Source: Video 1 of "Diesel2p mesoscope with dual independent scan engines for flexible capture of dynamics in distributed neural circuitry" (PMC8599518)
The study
The authors build a large field-of-view two-photon microscope with two independent scanning arms, and test it by imaging neurons in the brains of living mice through a cranial window. Each arm contains a deformable mirror (adaptive optics, AO), which can change the focal plane or correct optical aberrations.

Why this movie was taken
It tests the deformable mirror as a focusing element, with only its defocus term adjusted. It is a single greyscale panel of two-photon fluorescence. The caption does not name the mouse line; it is most likely a transgenic mouse with the calcium indicator GCaMP6s in excitatory neurons (brighter when calcium rises), and awake, as in the paper's calcium imaging. The depth of the focal plane is printed at top left (Z, in µm; 359 in the first frame and 423 in the last). Field 375 x 375 µm, acquired at 30 frames/s and labelled as displayed at 5x real time; no clock is printed. Scale bar 75 µm.

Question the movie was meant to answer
What happens to the image when the deformable mirror is used to change the focal plane, and how quickly does it happen?

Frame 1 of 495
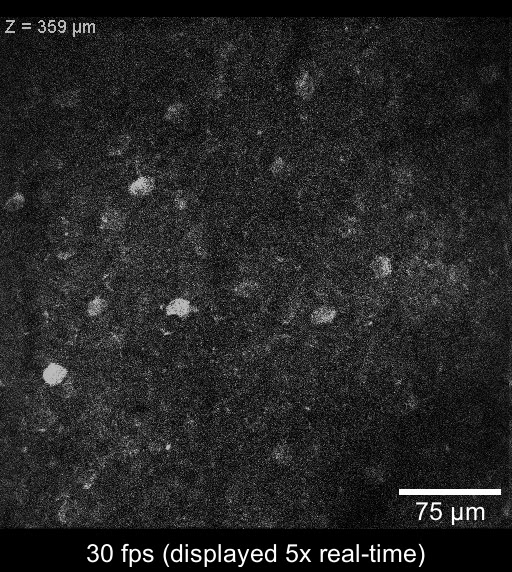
The tissue is living mouse cortex, where excitatory neurons sit scattered through a dense felt of axons and dendrites, the neuropil. If they carry GCaMP6s, as is likely, each cell reports its own firing: action potentials open voltage-gated calcium channels, calcium enters the soma, and the indicator brightens within a few hundred milliseconds or less, then fades over a second or so as calcium is pumped out. Two-photon excitation confines signal to a thin slice, here 359 µm deep, which in mouse cortex is probably deep layer 2/3 or layer 4; in visual cortex 350 µm falls within layer 4 [PMC7092962], but the area here is not stated.

The experiment will take that slice to 423 µm with the deformable mirror. Because somata are only about 15 µm across, a total shift of 64 µm should replace one set of neurons with another, so cells that vanish or appear need not have changed their activity.

At the starting plane, roughly a dozen or more somata stand out above dim neuropil, with a few short bright fragments that are probably dendrites or axons crossing the slice. Three or four somata are much brighter than the rest. They may be firing, but higher indicator expression, or a slice through the cell's middle, would look the same; a single frame cannot separate these.

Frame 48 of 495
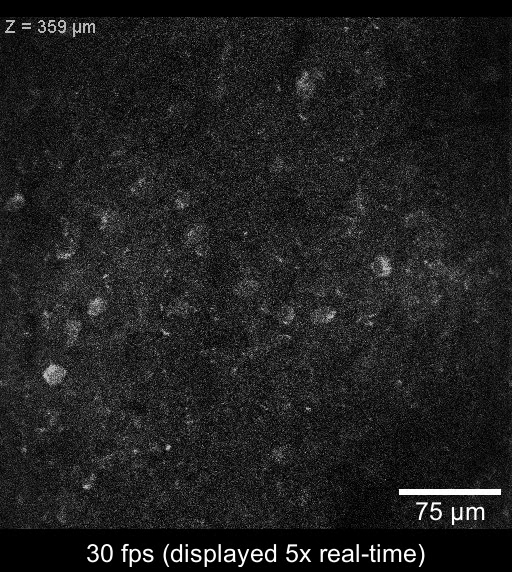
Neurons at 359 µm are firing and clearing calcium, partly in waves that recruit several cells at once. This settles part of the first note's uncertainty: two of the brightest starting somata fade almost into the neuropil, so they had probably just fired, rather than simply expressing more indicator. The brightest soma also dims, but stays conspicuous, perhaps because of repeated firing or a higher baseline.

An early group of about four somata, most on the left, brightens within a few frames of one another around frames 6–9, then declines. A larger wave follows around frames 27–34: roughly ten cells spread across the field light up, including a soma near the top, a left-edge soma with a short process, probably a dendrite, another low on the left, and several on the right. Most have faded by now. Onsets this clustered suggest shared input or a common change in brain state, though the frames cannot identify which.

Neighbours and micrometre-scale puncta keep their positions and brightness through these changes, which argues against tissue motion or refocusing. The rise within a few frames, followed by a slower decline, fits calcium indicator transients, probably bursts of spikes.

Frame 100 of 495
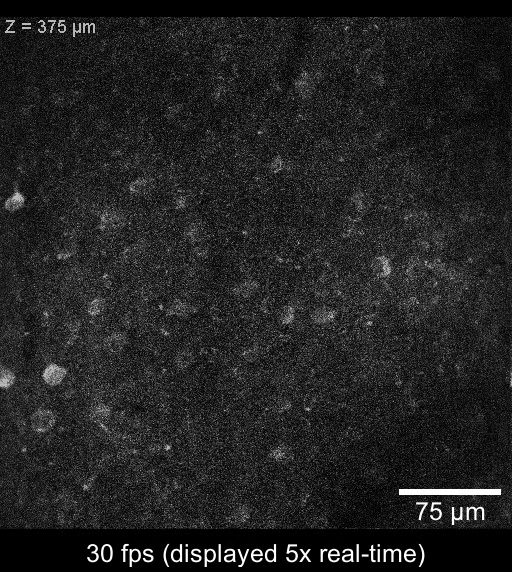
Neurons at 359 µm keep firing, some of them together. A soma near the centre of the field brightens and stays high while somata to its left peak and decline. Around frames 79–85 three more light up in quick succession: a left-hand soma that had faded earlier, a soma cut by the left edge, and a soma between centre and left edge. The left-edge cell's thin neurite reaches toward the persistently bright neighbour, and the last cell's long process runs back toward the left edge; both are probably dendrites, filling with calcium as the cell spikes. Apparent contact does not show a synapse. Around frame 94, still at 359 µm, an upper left-edge soma fires with its short process, and a ring-shaped soma, its nucleus excluding indicator, appears soon after.

At frame 100 the plane reads 375 µm. Most somata and puncta stay in place but lose about a fifth of their brightness, and somata that were absent one frame earlier show through faintly. A single intermediate focus would hardly keep micrometre-scale puncta so sharp, so this frame probably averages several scans, about a fifth of them taken after the mirror moved. The joint dimming is therefore mainly refocusing, not calcium clearance.

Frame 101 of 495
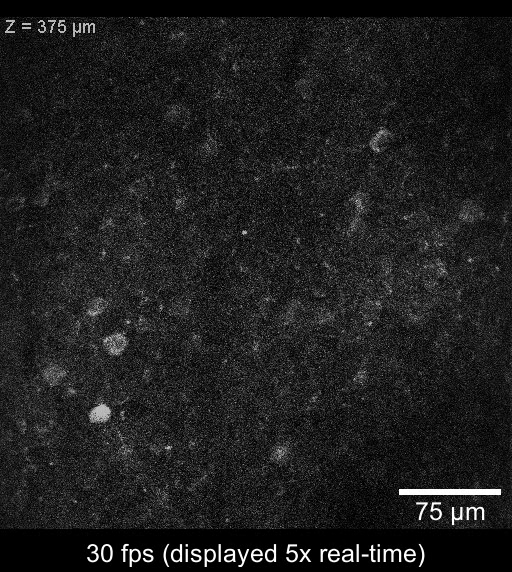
The slice now cuts through a different layer of neurons. Between frames 99 and 101, with frame 100 a faint blend of the two planes, both left-edge somata, the ring-shaped cell and several somata right of centre disappear, while a crescent-shaped soma and new puncta appear. GCaMP6s, if that is the indicator, takes hundreds of milliseconds or more to fade, so this many cells could not clear calcium together this fast; the mirror has moved the focus. The exchange looks complete here, since the old cells leave almost nothing behind.

Several somata persist at unchanged lateral positions, including the formerly bright left-hand cell, now much dimmer. A 16 µm step is about one soma deep, so these cells probably straddle both planes. Two left-hand somata that were absent at 359 µm and only hinted at in frame 100 are now plain: one is a ring around its nucleus, and the other is intensely bright throughout. That second cell may also be firing, but a simultaneous focus change cannot show it.

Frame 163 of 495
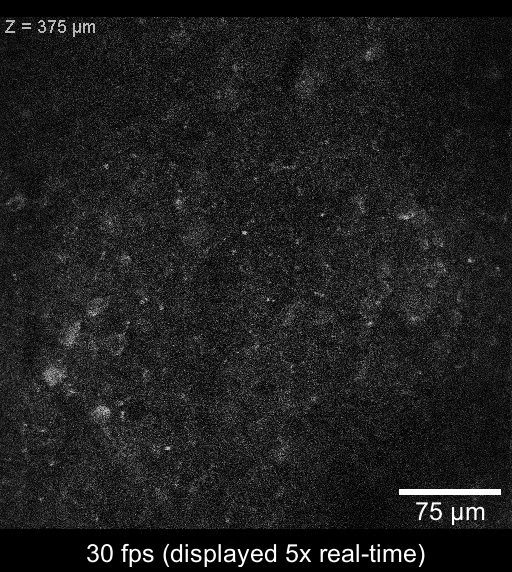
The neurons at the new plane are now firing and recovering one after another, which resolves the ambiguity left by the focus step. Depth stays at 375 µm and most puncta keep their places, yet the intensely bright left-hand soma fades to a modest level, so it had probably just spiked. The ring-shaped neighbour dims early too, so its brightness reflected activity as well as where it was cut.

The lower-left soma that straddles both planes flares around frames 112–116, by about half, and returns to its earlier level. Another left-hand soma flares next and declines, as does a cell on the right, and a short upright process just above that left-hand soma appears briefly around frame 132; this could be dendritic calcium or slight axial brain motion. Later a ring-shaped soma at the left edge and one near the top brighten within a few frames of each other and fade, and an elongated left-hand soma peaks at the end.

The puncta hold their brightness throughout, arguing against drift. Transients like these suggest sparse firing, with calcium extruded after each burst, and cells at this plane reporting activity normally after refocusing.

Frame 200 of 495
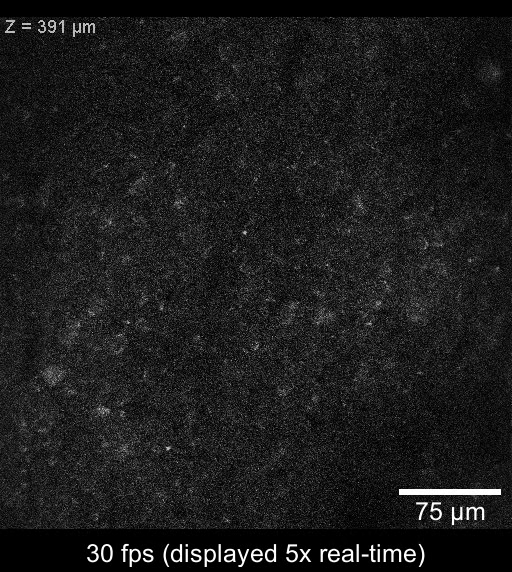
Sparse firing continues at 375 µm on both sides of the field. Around frames 170–172 several cells rise almost together: a soma near the right edge, undetectable shortly before, flares with a thin process running up and left, while two somata left of centre brighten at the same time. The process is probably a dendrite, filled with calcium by spikes travelling back from the soma. The right-edge cell loses half its signal in about six frames and fades to near background while a soma right of centre lights up and slowly declines; that cell's left-hand neighbour rises later. Such ordering alone does not show that one drives the next. Short neurite segments also appear briefly near this pair, perhaps dendrites or axons of other active cells.

On the left, the elongated soma fades, its upper neighbour brightens again, and the lower-left soma remains visible. A hazy soma in the upper-right corner appears just before the plane changes, so it is probably spiking.

The label then reads 391 µm, and most puncta and somata hold their places but dim together by about a fifth. As at frame 100, this frame probably blends scans from before and after the mirror moved.

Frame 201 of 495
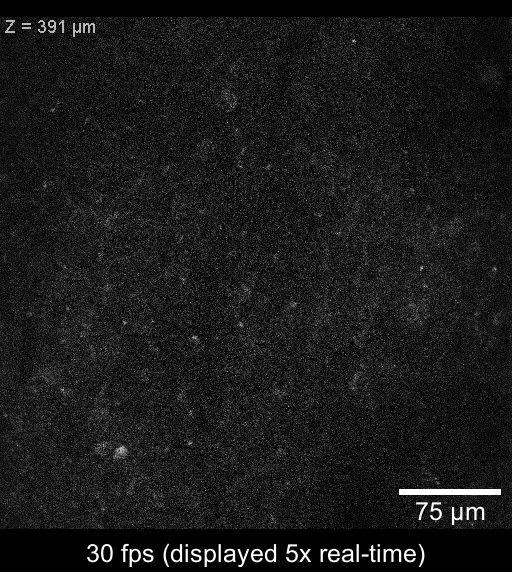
The optical slice has now moved deeper and cuts a new set of neurons and neurites, as it did at frame 101. After one blended frame, most of the earlier puncta vanish and others appear elsewhere, and the left-hand soma above the lower-left cluster disappears. Calcium extrusion could not clear so many structures together this quickly, and micrometre-scale axons and dendrites leave focus after only a small axial step. The old plane leaves almost no trace here, so the mirror has essentially finished moving.

The lower-left soma that stayed visible at 375 µm survives only as a haze, so the slice probably grazes its edge. The upper-right soma also dims in place. Conversely, a soma low on the left, only a faint smudge before, becomes bright beside a dim neighbour, and a ring-shaped soma emerges near the top, its nucleus probably excluding indicator. Both are probably cut nearer their middles; whether the bright one is also firing needs later frames at this depth.

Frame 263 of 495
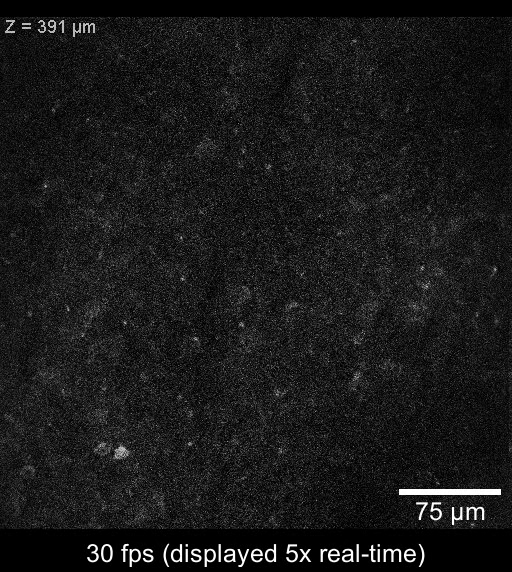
With the slice held at 391 µm, sparse firing is again what changes the picture. The ring-shaped soma near the top holds level for about eight frames after the step, then flares to its peak within two or three frames; it loses half that signal in about seven frames and, after a weak later rise, ends near background. The flare was therefore a separate burst, and its emergence at frame 201 came mainly from the new cut, perhaps with some residual calcium. Puncta hold their places, which argues against refocusing.

A soma on the right flares at about the same time as the ring-shaped cell. A soma in the lower right then brightens and slowly declines, and another, farther down, flares at frame 227 and fades. A thin neurite in the lower centre lights up around frame 238 and fades, probably from calcium in a dendrite or axon whose soma lies outside the slice.

The bright low-left soma stays the brightest cell but dips by about a third and recovers, so its calcium does vary on a high baseline; high expression or sustained firing could set that baseline. Its neighbour dips and recovers at the same times. Shared input is possible, though light spilling between touching cells could also link them.

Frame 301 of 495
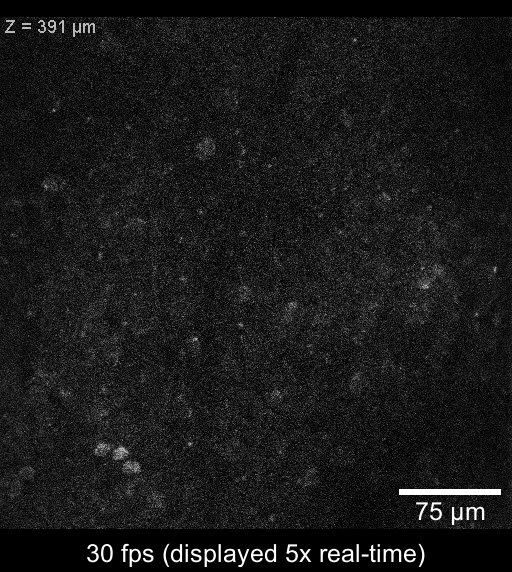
Neurons at 391 µm fire in a loose wave, and some fire again after recovering. Around frames 267–273 roughly ten cells rise within about a second of one another, including a left-hand soma, a close pair on the right and the lower soma on the right that fired at frame 227. Puncta hold their places, so refocusing is unlikely; shared input could time such a group. A lower-right soma then brightens over roughly a dozen frames, stays high and declines, as expected when bursts of spikes load calcium that is later pumped out.

In the low-left group, the dimmer neighbour sinks almost into the neuropil, then rises and stays bright. A third soma just beyond the bright cell, which had risen weakly before, then flares within about six frames. Three touching bright somata need not be connected or driving each other.

Another soma, just below the ring-shaped one near the top, and a few other cells also strengthen by the end, while the ring-shaped soma itself stays dim.

The persistently bright low-left soma has dimmed modestly, so elevated calcium probably contributed to its brightness, alongside any high indicator expression.

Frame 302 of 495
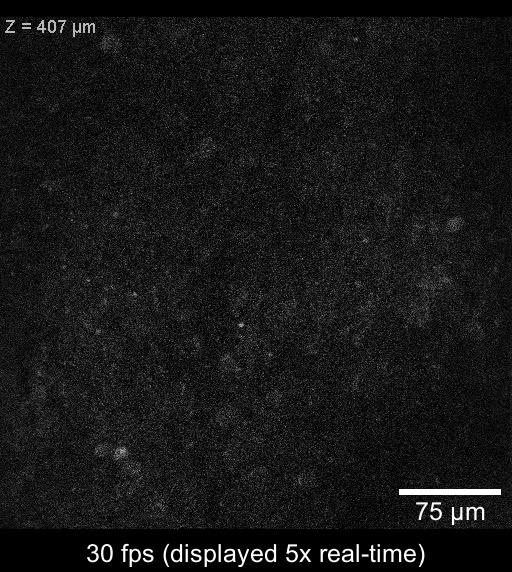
The optical slice has moved deeper again, so it now samples another set of neurons and neurites. From one frame to the next, the two neighbours in the low-left trio collapse to haze, the paired somata on the right blur, and many puncta nearly vanish. Other somata appear near the top left and on the right. Calcium extrusion and GCaMP6s decay, if that is the indicator, are too slow for such widespread loss.

The trio's middle cell stays in place but loses about a third of its brightness, so its body probably extends farther into the new plane than its neighbours', which apparently sit shallower. One small punctum near the centre also persists and looks brighter; it may be a process running vertically, such as an apical dendrite, which would keep its lateral position as depth changes.

A faint residue of the old plane, about a fifth of its brightness, still lies over the new one, so some of the haze is probably left over from scans taken before the mirror moved. At frames 100 and 200 the proportions were reversed, with a fifth from the new plane. The 407 µm label therefore fits those steps, each label appearing with the first scans at the new depth. Whether the newly visible somata are firing cannot yet be judged.

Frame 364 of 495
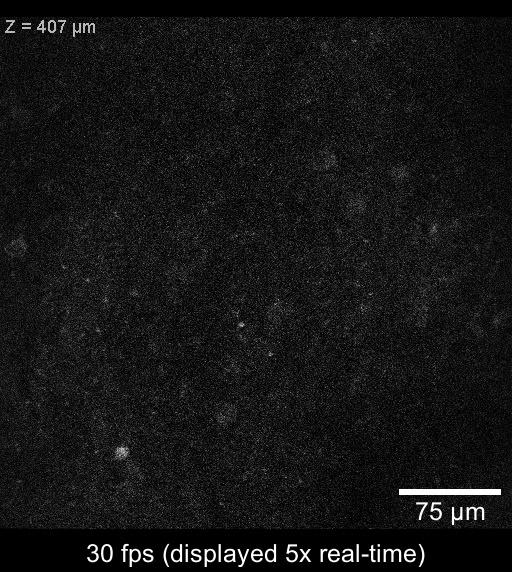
Neurons at 407 µm are firing, first as a loose group and then quietly. A soma below the central punctum brightens early. Around frames 318–325 several cells rise together, among them a lower-right soma, a diagonal pair right of centre and others on the right. By about frame 335 most of them, and the surrounding neuropil, have dimmed together. Puncta hold their brightness, so this is probably falling activity rather than a shift of focus. The cells visible just after refocusing near the top left and on the right also fade, so some had probably fired recently.

Later, a left-edge soma appears and remains visible, several upper-right somata rise at different times, and the soma below the punctum brightens again, probably a second burst.

The low-left soma is no steady source: it flares around frame 331, just as the others fade, and again near frame 360, while its neighbours' haze disappears. It fires on a high baseline, which high expression or raised resting calcium could explain.

The lower-right flare loses half its signal in about seven frames. At 33 ms per frame that is 0.23 s; reported means in GCaMP6s transgenic mice are 0.36–0.65 s [PMC4177405]. The 5x playback label suggests about 170 ms per frame, making it roughly 1.2 s, so the longer figure is likelier.

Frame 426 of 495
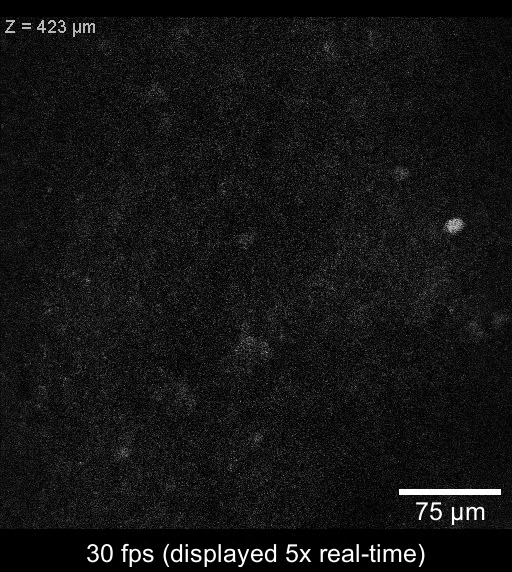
Neurons at 407 µm fire in turn until the mirror moves the slice again at frame 408, this time to 423 µm. A soma beside the central punctum brightens with a short upward process, probably its dendrite, then fades. The soma below the punctum peaks and clears, and another in the lower left flares as it does. Around frame 400 an upper-left soma with an upward process, probably another pyramidal cell, fires as well.

After refocusing, the central punctum is gone and a soma with an upward process sits just below its place, probably a pyramidal cell with its apical dendrite. Frame 408 again keeps a quarter or so of the old plane. The brightest cell, on the right, was already rising at 407 µm over the last forty frames, so it straddles both planes, and its jump may combine activity with a better cut. At fixed depth it then dims by about a fifth, while the soma with the process and several others fade faster, as calcium clearance would predict.

The persistent low-left soma had dimmed and recovered before the step. Its faint signal at 423 µm weakens my simple cell-body explanation: a soma about 15 µm across should not span 32 µm, so an attached process, another cell or a thick optical slice may contribute.

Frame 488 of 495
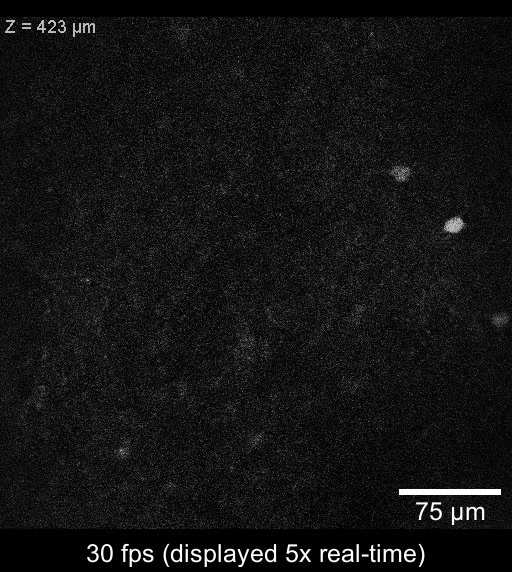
At 423 µm the neurons keep firing sparsely with no further refocusing. The probable pyramidal cell below centre fires again: its soma and tapering upward process brighten together by about a third of the way through, then largely fade within ten frames. This fits calcium entering both soma and apical dendrite during a burst. Several somata and thin neurites to its right brighten faintly at about the same time, perhaps from shared input, though slight axial brain motion could contribute.

The upper-right soma rises and falls repeatedly and is strongest at the end, so it has probably fired several bursts. The right-edge soma strengthens and stays visible while its dimmer neighbour disappears.

The brightest cell stays bright but is not constant: it falls and recovers by about a quarter several times, and its last two peaks roughly match those of the upper-right soma. Repeated firing on a high baseline, or slight axial motion, could do this. It looks evenly filled, but its display brightness is partly saturated, which would hide a darker nucleus and shrink its swings, so neither indicator in the nucleus nor steady calcium can be inferred.

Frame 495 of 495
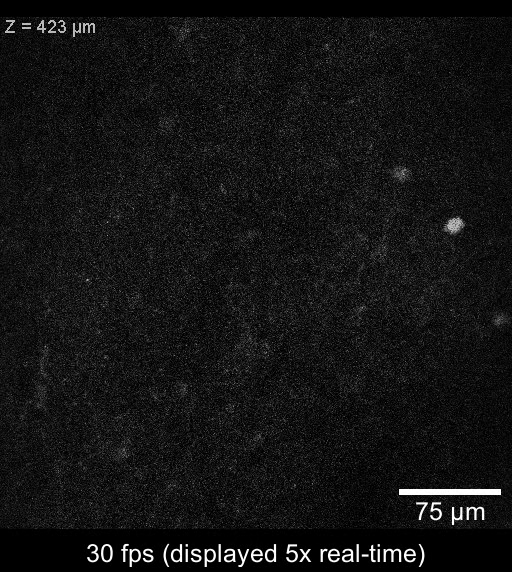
The upper-right neuron is clearing calcium at 423 µm: its soma dims by about a quarter over these seven frames, so the strong signal at frame 488 was probably the peak of a burst. If each movie frame spans about 170 ms, this decline lasts roughly 1.2 s, which suits GCaMP6s better than 0.23 s would.

Meanwhile a faint soma near the left edge brightens first, peaking around frame 491, and a thin process above it becomes clear in the last two frames as the soma fades. Another faint soma with an upward process appears right of centre, only at the end. Both resemble pyramidal cells with apical dendrites filling with calcium, though slight axial brain motion could also bring dendrites into the slice. The brightest cell stays bright, but partial display saturation hides small changes.

Across the movie, each refocusing exchanged the visible neurons through a single blended frame, with the old plane just before it and essentially the new plane just after, whereas activity within a plane spread over many frames, sometimes cell by cell and sometimes in loose groups. The focus change therefore took no longer than about one movie frame; the mirror's exact settling time is not resolved.

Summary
In mouse cortex, excitatory neurons fire brief bursts. If they carry GCaMP6s, as is likely, calcium entry brightens each soma, and sometimes a neurite, until calcium is pumped out. Two-photon excitation samples a thin slice of these cells. At 359 µm (frames 1–99), somata brightened and faded, about ten of them in one wave around frames 27–34. New sets of neurons and puncta appeared at frames 100–101 (375 µm), 200–201 (391 µm), 302 (407 µm) and 408 (423 µm), while some straddling somata kept their lateral positions. Within each plane, firing was sparse, with single-cell bursts and looser groups: a right-edge soma and probable dendrite flared at frame 172, about ten cells rose around 267–273, a group at 407 µm rose near 320 and dimmed with the neuropil by 335, and a probable pyramidal cell fired again near 447. The upper-right soma was clearing calcium by frame 495. No clock is shown. Clear transients lost half their signal in about 4–7 frames; with the 5x playback label, this favours about 170 ms per movie frame, or roughly 82 s in total.

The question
The movie answers this partly. Defocusing the mirror moves the optical slice: somata and micrometre-scale puncta were exchanged together at all four 16 µm steps, whereas calcium transients spread over many frames while puncta held still. Persistent somata kept their lateral positions, so the field did not visibly shift sideways, and neurons still reported transients at each plane. Each exchange passed through one partial frame: frames 100 and 200 were about one fifth new plane, frames 302 and 408 roughly 70–80% new, evenly over the field, with almost pure old and new images on either side. This fits several scans averaged into each movie frame, with the switch falling between scans. The labels then agree with the image and do not lead it. The change took no longer than about one movie frame, probably 170 ms, and may have been as short as one 33 ms scan. Settling time, true step size and resolution remain unmeasured.

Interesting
1. A low-left soma stayed visible from 391 to 407 µm, with bursts of its own on a high baseline, and left a faint signal at 423 µm, though a soma is only about 15 µm across. An attached vertical process, a stacked neighbour or a thick optical slice could explain this. Confidence in the persistence is high, in the cause low. A fine z-stack, with sub-micrometre beads to measure slice thickness, would separate them.

2. The brightest cell at 423 µm stayed bright while swinging by about a quarter, and looked evenly filled. Its display was partly saturated, so nuclear indicator and true swing size cannot be judged; confidence that it had a high baseline is moderate. Unclipped data, a nuclear marker or a calcium-insensitive reference fluorophore would test it.

3. Many cells began to brighten together, most clearly at 359 µm around frames 27–34, more than chance timing would give, while puncta stayed steady. Shared input or a change in brain state is possible; confidence in the clustering is moderate to high, in its cause low. Longer recordings at one depth, with running and pupil size tracked and a calcium-insensitive structural marker to exclude motion, would test it.

